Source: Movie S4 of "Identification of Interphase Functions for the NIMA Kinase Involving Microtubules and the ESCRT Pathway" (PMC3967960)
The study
The authors work with the filamentous fungus Aspergillus nidulans, which grows as long polarized cells. They use genetics and live spinning disc confocal microscopy to ask whether NIMA, a protein kinase known for its role in mitosis, also has functions outside mitosis.

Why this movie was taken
It is part of the experiments on cells with extra (ectopic) NIMA. The strain (MG385) carries NIMA-GFP under the regulatable alcA promoter and EB1 tagged with a red fluorescent protein (EB1-CR). EB1 binds the plus ends of microtubules and is used to follow them. Cells were germinated with glycerol as carbon source, which allows alcA-NIMA-GFP expression. The movie is a single greyscale panel showing the EB1-CR signal; NIMA-GFP is not displayed, according to the caption. Frames are 1 s apart for about 2 min (122 frames). No clock, scale bar or labels are visible in the frames seen, and which end is the growing tip is not marked.

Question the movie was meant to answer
How does EB1-CR move within the cell, including near its ends, when ectopic NIMA-GFP is expressed?

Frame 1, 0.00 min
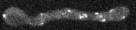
This is a single Aspergillus nidulans germling, a young cell that has left its spore and is growing as a tube. The rounder, wider end is probably the spore body and the opposite end the growing tip, though the movie does not mark them. In interphase hyphae, microtubules grow from spindle pole bodies on the nuclei and from other organizing sites, mostly extending along the cell. Their dynamic plus ends reach toward the tip, where they help deliver growth cargo and keep growth straight. EB1 binds growing plus ends and falls off when growth stops, so EB1-CR should appear as travelling comets over a soluble cytoplasmic pool. NIMA kinase is best known for driving mitotic entry; here extra NIMA-GFP, not displayed, tests whether it also alters plus-end behaviour.

EB1-CR now sits in about a dozen compact foci above a diffuse cytoplasmic haze, so much of the protein is probably unbound. Foci spread along the tube favour a cytoplasmic interphase array over a lone mitotic spindle. Several cluster mid-cell, perhaps neighbouring plus ends or an organizing site. Others lie at the cortex, including a strong one at the rounder end and a weaker one near the opposite end. One frame cannot distinguish moving comets from EB1 held in place.

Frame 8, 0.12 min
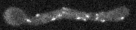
EB1-CR is being carried along the cell in both directions, while some of it stays nearly still. The focus at the spore-body pole holds there for about two seconds. It, or one replacing it, then appears inside the spore body and runs to the neck, away from the cell end. Mid-cell, another focus travels past the bend toward the spore body, a second follows, and a shoulder focus near the presumed tip probably moves inward too. Just beyond the neck, a fainter focus advances the opposite way and then slows.

Travelling foci argue against EB1 being simply fixed in place. Inward runs could be comets on microtubules growing from the end, on ones that curve back at the cortex, or whole filaments sliding. Crossing most of the spore body in about four seconds seems fast for polymerization alone, so transport or sliding is possible, though there is no scale bar. The mid-cell cluster rearranges only slightly, and the focus near the presumed tip persists, so EB1 may be held at paused ends or organizing sites. Without a control, none of this can be assigned to NIMA.

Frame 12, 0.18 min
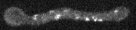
EB1-CR is alternating between runs and stops, with moving foci halting beside others already there. The focus that left the spore body clears the neck, slows, and settles beside a cortical focus that has barely drifted. Mid-cell, one focus moves away from the spore body and joins another as a single bright patch, which then stays put. EB1 is probably gathering at shared sites or bundled filaments, though foci could simply overlap in projection.

Near the bend, another focus lingers, then runs toward the spore body, covering most of a tube width in about one second before slowing. If the tube is 2-3 µm wide, as is typical, that is near 2 µm/s, well above usual microtubule growth in this fungus and more like motor-driven movement, if it is one focus throughout. At the presumed tip, EB1 seems to cross from one side to the other and then move inward, leaving the apex without a focus. The spore body is also clear, while the cluster toward the tip changes little.

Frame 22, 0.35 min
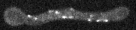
EB1-CR is still being redistributed between sites, and the mid-cell patch that had seemed settled now breaks up, so it was a temporary gathering, not a fixed anchor. The patch stretches into a short strand, then one focus crosses toward the opposite side and stays there. Meanwhile a focus from the tip side of the bend runs back along the cortex, slows, and overlaps EB1 that probably comes from the patch. Two foci then separate, though they could have passed or rebounded.

Another focus probably leaves the shoulder beside the patch and runs steadily to the spore-body neck, overtaking a nearly stationary one, at about a third of a tube width per second. With the assumed 2-3 µm width, that is near 0.7-1 µm/s, several times typical microtubule growth here, so motor-driven transport or filament sliding remains more likely than polymerization alone.

The subapical focus is gone within two seconds, probably moving inward to join the tipward cluster. After that, neither the spore body nor the presumed apex holds a clear focus, so plus ends are not visibly accumulating at either end.

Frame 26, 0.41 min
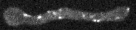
EB1-CR is now reaching the presumed growing tip. A cortical focus of the tipward cluster stretches and resolves into two that run outward in tandem, probably along one track. The leader curves around the cell end and is at the apex within about four seconds; the follower stops about a tube width behind it, still on the cortex they came along. The leader covers somewhat more than half a tube width per second, above 1 µm/s at the assumed 2-3 µm width. Fast motion therefore also occurs outward, and motor-driven transport or filament sliding remains easier to explain than growth alone. One frame at the apex cannot show whether EB1 is retained.

Elsewhere, EB1 foci part company. Mid-cell, one runs tipward and stalls, while its neighbour creeps toward the spore body and the shoulder focus runs that way before slowing. At the neck, two nearly still foci drift apart, then separate faster in opposite directions. This would fit antiparallel microtubules, or sliding between them, but no filaments are labelled to tell.

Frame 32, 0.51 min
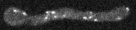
EB1-CR is now held at the presumed growing tip: the apical focus persists throughout these six seconds with only slight shifts, the first sustained signal there. At the opposite end it turns back. A focus leaves the neck and runs along the spore-body cortex at up to half a tube width per second, slows near the far side, then reverses and heads toward the neck. A growing plus end should not simply back up, so motor-driven movement, sliding or a second overlapping focus is more likely.

The other neck focus runs tipward at about a third of a tube width per second. It meets an EB1 focus near the bend, and the two appear to pass, separating in opposite directions, which supports passing over lasting fusion. Nearby, a cortical focus stretches across the tube and EB1 settles opposite, while the shoulder focus joins the patch. In the tipward cluster, one focus creeps outward.

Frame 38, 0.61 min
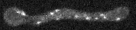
EB1-CR leaves the presumed tip, so the apical hold in my last note was a temporary stop, not stable anchoring. The focus peels off the apex onto the cortex opposite the one it arrived along, so it has turned around the cell end. It travels inward, speeding up from a crawl to roughly half a tube width per second, and reaches the tipward cluster. A shrinking microtubule should lose EB1, so this persistent focus more likely marks a plus end that has curved round the tip and now points inward, or one moved by a motor or a sliding filament; the final speed favours the latter. EB1 on the opposite subapical side barely moves, so behaviour differs even within one cell end.

Paused EB1 restarts elsewhere. In the spore body, a focus waits about three seconds, then moves abruptly to join the one near the neck. Past the neck, another stalls, then accelerates toward the spore body. Mid-cell, two foci merge for about two seconds, then separate and settle, another transient encounter. A focus from the tipward cluster runs outward and stops where the returning focus arrives, perhaps on a shared track.

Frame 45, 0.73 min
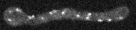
EB1-CR is trafficking both ways through the spore-body neck. The focus that had restarted past the neck travels in along one cortex and crosses most of the spore body, averaging about a third of a tube width per second. On the opposite cortex, EB1 separates from the neck-side patch, leaving a focus behind, and runs out to meet a nearly stationary one that has just appeared. Separate, perhaps antiparallel, tracks are likely. The fast inward run again suggests motors or sliding.

A slower class also stands out: two foci of the tipward cluster creep toward the presumed tip at under a tenth of a tube width per second, roughly 0.1-0.2 µm/s at the assumed width, compatible with ordinary plus-end growth. Meanwhile EB1 probably leaves this cluster quickly toward the bend, then slows.

The subapical focus advances briefly, stalls short of the apex and dims. EB1 may be dissociating as growth stops, or moving out of focus.

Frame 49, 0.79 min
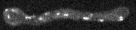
EB1-CR circulates in opposite directions within the spore body. One focus rounds the pole along the cortex, accelerating to about half a tube width per second, while another moves more slowly the other way just inside it. This suggests separate tracks, perhaps microtubules bent around the cell end. The polar focus does not pause, so this end is not capturing it.

Toward the presumed tip, one of the two creeping foci speeds up to about a third of a tube width per second and reaches the subapical focus; the other still creeps. The slow movers I treated as a class can therefore switch, probably between growth-like movement and transport or sliding. The subapical focus brightens again in place, so moving out of focus or renewed binding fits its earlier dimming better than permanent EB1 loss.

Mid-cell, two foci overlap, then part toward opposite ends. Another probably rushes back into the tipward cluster and merges there, suggesting that site repeatedly receives and releases EB1-marked ends.

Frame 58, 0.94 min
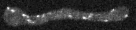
EB1-CR again rounds the presumed tip and returns. One of the paired foci runs to the apex, slows there for about two seconds, then heads back along the opposite cortex, accelerating to nearly half a tube width per second. Its partner waits subapically, then follows the outward leg to the apex. In the spore body, the two foci that were moving oppositely end differently. The one that rounded the pole stops just past it, and EB1 stays there for about six more seconds. The slower inner one curves out to the far cortex, follows it, and speeds up into the neck. This end can therefore hold one EB1-marked end while another leaves.

Plus ends reaching the apex would ordinarily be expected to lose EB1 and shrink. Here EB1 probably stays on ends that keep growing around the curve, or on ends and filaments moved along the cortex by motors or sliding. Only a control could link this to NIMA.

Near the neck, one focus moves toward the spore body in two jumps separated by a pause, while a mid-cell focus and one beyond the tipward cluster creep tipward at speeds compatible with growth.

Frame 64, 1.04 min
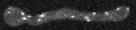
EB1-CR is streaming around the presumed tip as a loose convoy. The leading focus slows on the opposite subapical cortex, edges back, then travels inward at a modest pace. The one left at the apex sweeps around it and follows onto the same cortex. A third runs outward at about half a tube width per second, reaches the apex, and slows sharply. This third focus is probably the one I called growth-like, so it too switched to fast movement. Repeated use of one route suggests EB1-marked ends moving along a shared microtubule bundle bent around the apex, by motors or sliding, with the apex slowing but not trapping them.

At the neck, paired foci diverge: one reaches the spore body and stops, while the other creeps tipward, as growing antiparallel microtubules might. The tipward cluster splits, its cortical member moving slightly toward the tip. EB1 at the spore-body pole holds for several more seconds, then dims, so dwell there can be long even though the apex keeps turning over.

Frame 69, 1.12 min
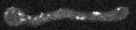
The EB1-CR convoy that rounded the presumed tip is now gathering farther back. Its trailing focus accelerates to roughly three quarters of a tube width per second, about 1.5-2 µm/s at the assumed width, and closes on the slower leader. Both stop at a cortical focus that has hardly moved, and the three condense into one elongated patch. The track probably continues there, but EB1-marked ends queue, perhaps where filaments overlap in a bundle. The third focus dwells at the apex for about three seconds, then follows the same inward cortical route, again arguing against lasting apical capture.

The nearby tipward cluster, steady for several seconds, empties within about one second as EB1 runs toward the bend. It slows beside a focus creeping the other way, so even this persistent site is not a fixed anchor.

Near the neck, EB1 separates in both directions. Two foci creep slowly into the spore body, compatible with growing plus ends, while another settles at its pole.

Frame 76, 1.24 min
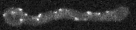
EB1-CR has cleared the presumed tip, and the queue behind it breaks up, so that gathering was also temporary. The last focus from the apex runs inward at about half a tube width in its first second, then slows and stalls short of the queue. Within the queue, the leading focus moves inward and decelerates; a second probably catches up with it while a third stays behind. The shared cortical route is still in use, with EB1-marked ends moving in short runs rather than as one unit.

In the spore body, one focus follows the cortex toward the neck while a neck-side focus pauses, then runs inward and passes it the opposite way, supporting separate, perhaps antiparallel, tracks. The other neck-side focus stays almost still, so the creeping I compared with growth did not continue. EB1 at the pole holds throughout, about as long as the first hold at the apex.

Beyond the neck, a focus advances tipward and pairs with another. EB1 brightens in place at the bend, suggesting renewed binding or movement into focus.

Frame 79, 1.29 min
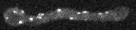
EB1-CR moves in brief bursts followed by stops, over just three seconds. At the neck, one focus jumps tipward by nearly half a tube width in the first second, then slows short of the paired foci. The focus on the same spore-body cortex follows part of the way and halts at the neck. The opposite neck-side focus resumes creeping into the spore body, at under a tenth of a tube width per second. That is compatible with growth, so my note that creeping had not continued described a pause. EB1 at the pole finally moves off, so the long dwell there was also reversible.

Probably one EB1-marked end breaks from the subapical queue, runs toward the bend, then edges back, while the rest creeps after it. A backward step again favours sliding or motor tension over growth. On the opposite cortex, another focus runs spore-ward for one second and stops. Two mid-cell foci converge into one bright patch, though overlap would look similar. The presumed apex stays empty, and the two foci nearest it barely move.

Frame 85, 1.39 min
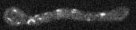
EB1-CR gathers at the spore-body neck, and within six seconds the signal there becomes an arch rather than a spot. A focus runs off the spore-body cortex, covering over half a tube width in one second, and joins the neck focus. The patch briefly resolves into two foci, then spreads into the curved strand. EB1-marked ends are probably gathering on a bundle that then bends, though EB1 along the filament or motion blur could look similar. At the pole, EB1 appears to leave toward the neck while another focus moves poleward past it, again suggesting separate tracks.

Toward the tip, the two foci that had been nearly still draw together over about four seconds and hold as one bright patch, while the queue behind creeps toward the bend as its trailing focus catches up. A focus on the opposite cortex crosses the tube and fades, by EB1 loss or leaving focus. Another creeps tipward at growth-like speed. The presumed apex stays empty.

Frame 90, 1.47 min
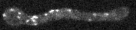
EB1-CR repeatedly comes together and separates this interval, and several recent gatherings prove temporary. Mid-cell, a focus runs spore-ward at up to half a tube width per second and joins a cortical patch as a short bar. The bar then splits: one part heads spore-ward, another stays, and a third moves back tipward at similar speed. Either the arriving end reversed or it passed one moving out. Both fit motor-driven movement or sliding along a shared bundle better than growth alone.

The tipward pair also separates. One focus creeps, bursts spore-ward, then slows, while the other edges tipward at growth-like speed, so the two may lie on antiparallel microtubules. The presumed apex stays empty.

At the neck, the arch holds for about two seconds before breaking into several foci, so the bend was short-lived. In the spore body, the poleward focus reaches the pole, slows and stops, so the pole holds EB1 again, at least for two seconds so far. Another focus appears on the neck-facing side, by renewed binding or movement into focus.

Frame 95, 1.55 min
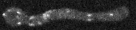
EB1-CR is showing fast and slow behaviour side by side, with the slow class clearest toward the presumed tip. There, the separated pair keeps parting: one focus creeps steadily spore-ward at about a tenth of a tube width per second until it lies opposite a nearly still cortical focus. The other edges tipward, slowing short of the empty apex. Steady opposite drift at such speeds fits plus ends growing on antiparallel microtubules, though slow sliding would look similar.

Nearer the spore body, motion is quicker. As the arch remnants disperse, one focus probably leaves them for the mid-cell group, at roughly a third of a tube width per second. Another lingers at the neck for about three seconds, then probably runs into the spore body. The mid-cell foci condense into one patch, separate, then form a broad, dimmer patch, so partial EB1 loss or filaments leaving focus is possible. EB1 at the spore-body pole holds throughout, with no reversal yet.

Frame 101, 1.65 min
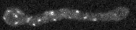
EB1-CR at the spore-body pole finally leaves: it runs inward, speeding up within about two seconds, toward a nearly still focus. The dwell was reversible again, and the site soon refills. Near the neck, a cortical pair separates in opposite directions. One part rounds the cortex at half to three quarters of a tube width per second and reaches the pole. The other moves neckward, then seems to reverse into the spore body. Such reversal again favours motors or sliding.

The mid-cell patch briefly looks star-like, probably several EB1-marked ends or short filaments converging. Within a second it is a compact cluster about half a tube width tipward, while EB1 on the opposite cortex moves the same way, so linked filaments may be pulled together.

Toward the tip, one focus keeps creeping spore-ward while its neighbour opposite bursts tipward. The leading focus slows short of the apex and fades, as expected if growth stops and EB1 dissociates, though leaving focus is possible.

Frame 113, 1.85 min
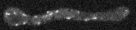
EB1-CR returns to the presumed tip slowly. A faint focus appears just behind the apex, creeps around it along the cortex over about four seconds at under a fifth of a tube width per second, brightens, and shifts slightly onto the opposite cortex. A growing plus end following the curve of the cell end could do this without a motor. The focus that faded last time may have been out of focus or regained EB1 as growth resumed, or this may be a different end. Farther back, one cortical focus hardly moves for twelve seconds, while its partner apparently withdraws about one tube width spore-ward, then comes back, quickly at first and then at a creep, if it is one focus.

In the spore body, an elongated central focus waits about six seconds, then stretches poleward and separates into foci, so several EB1-marked ends probably shared that filament or bundle. EB1 on the cortex briefly forms a broad patch, then moves into the neck. EB1 gathered at the neck divides, sending a focus the opposite way along the other cortex at about a third of a tube width per second.

The mid-cell cluster loosens into an oblique strand of foci, probably ends spread along a bundle.

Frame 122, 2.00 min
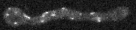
EB1-CR leaves the presumed tip again, in one of the longest uninterrupted runs so far. The apical focus edges inward for about two seconds, then travels along the cortex at nearly half a tube width per second (about 1 µm/s at the assumed width). It covers roughly three tube widths before slowing. The apex is left without a focus, so retention there was again brief. Such a sustained run far outpaces ordinary microtubule growth, favouring motor-driven movement or filament sliding.

On the opposite cortex, a trailing focus creeps tipward at growth-like speed, then speeds up and merges with its slower partner as the runner passes the other way, so adjacent tracks carry opposite traffic.

In the spore body, EB1 brightens into a short bar, lingers, then moves into the neck and slows there as a cortical streak, probably several ends on one bundle. Another focus creeps poleward opposite. Mid-cell, two foci creep tipward as growing ends might. Without a control, NIMA's contribution remains unresolved.

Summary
In interphase Aspergillus nidulans, EB1 binds growing microtubule plus ends, which normally extend toward cell ends and lose EB1 when growth stops. In this germling, EB1-CR forms a dozen or more foci spread along the cell throughout, fitting an interphase array. They move in both directions about equally often, mixing pauses, slow creep and brief fast runs. EB1 first reaches the presumed apex at about 0.4 min, holds there for about seven seconds, and leaves along the opposite cortex by 0.61 min. At 0.9-1.2 min three foci round the apex the same way, and another does so slowly near 1.8 min before a long inward run to 2.00 min. Similar rounding occurs in the spore body. Gatherings form and break up, including mid-cell patches and the neck arch at 1.39 min. Most movement is slow: typical moving foci cover just under a tenth of a tube width per second, about 0.2 µm/s at an assumed 2-3 µm width. That is near the 0.18 µm/s growth reported for a similar fungus (PMC8633829). The fastest runs reach half a tube width per second or more, too fast for that growth, and probably involve motors or sliding, but no filaments or motors are shown.

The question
With ectopic NIMA-GFP expressed, EB1-CR moves both toward and away from the cell ends. At the presumed tip it does not simply arrive and disappear: foci dwell for seconds, turn around the apex, and move inward along the opposite cortex while still carrying EB1 (0.41-0.61, 0.94-1.24, 1.8-2.00 min). Some foci fade short of the apex, so EB1 loss probably occurs too. The paper's wild-type movie (S5) looks different: about nine in ten moving EB1 steps go tipward, and comets that reach the apex dim there, with none seen leaving in about three minutes. In another germling (S3), ectopic NIMA-GFP sits on the EB1-CR foci. Together these make an effect of NIMA on plus ends at the tip plausible. They do not prove it: S5 is a hyphal tip at 35°C rather than a matched germling, and in Neurospora EB1 comets move both ways in germlings and also backward from the apical dome in hyphae without added NIMA (PMC3741187). The movie answers the descriptive question clearly for this one cell.

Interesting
First, EB1 foci switch between creep and bursts (0.79, 1.12 min). Growing microtubules may also be slid or carried by motors. I am fairly sure of the bursts, less of the cause, since neighbouring foci could be confused at 1 s intervals. Occasional fast runs also occur in the wild-type movie, so bursts need not come from NIMA. Faster imaging with labelled tubulin, with photobleached marks on filaments, would separate sliding from growth; dynein or kinesin mutants would test motors.

Second, the neck arch at 1.39 min breaks up within seconds. It could be a bundle buckling under compression, with EB1 spread along it. Confidence is low to moderate, because several adjacent foci could look alike. Tubulin imaging in three dimensions would tell.

Third, foci that round the tip all arrive along the same cortex and leave along the opposite one. One reading is that plus ends escape the usual catastrophe at the apex and keep growing around it, perhaps along a bundle bent there. Confidence is fairly good for the path, low for the mechanism. EB1 and tubulin should be imaged together in germlings with and without induced NIMA, counting how often ends stop, shrink or turn at the tip, with a kinase-dead NIMA as a further test.

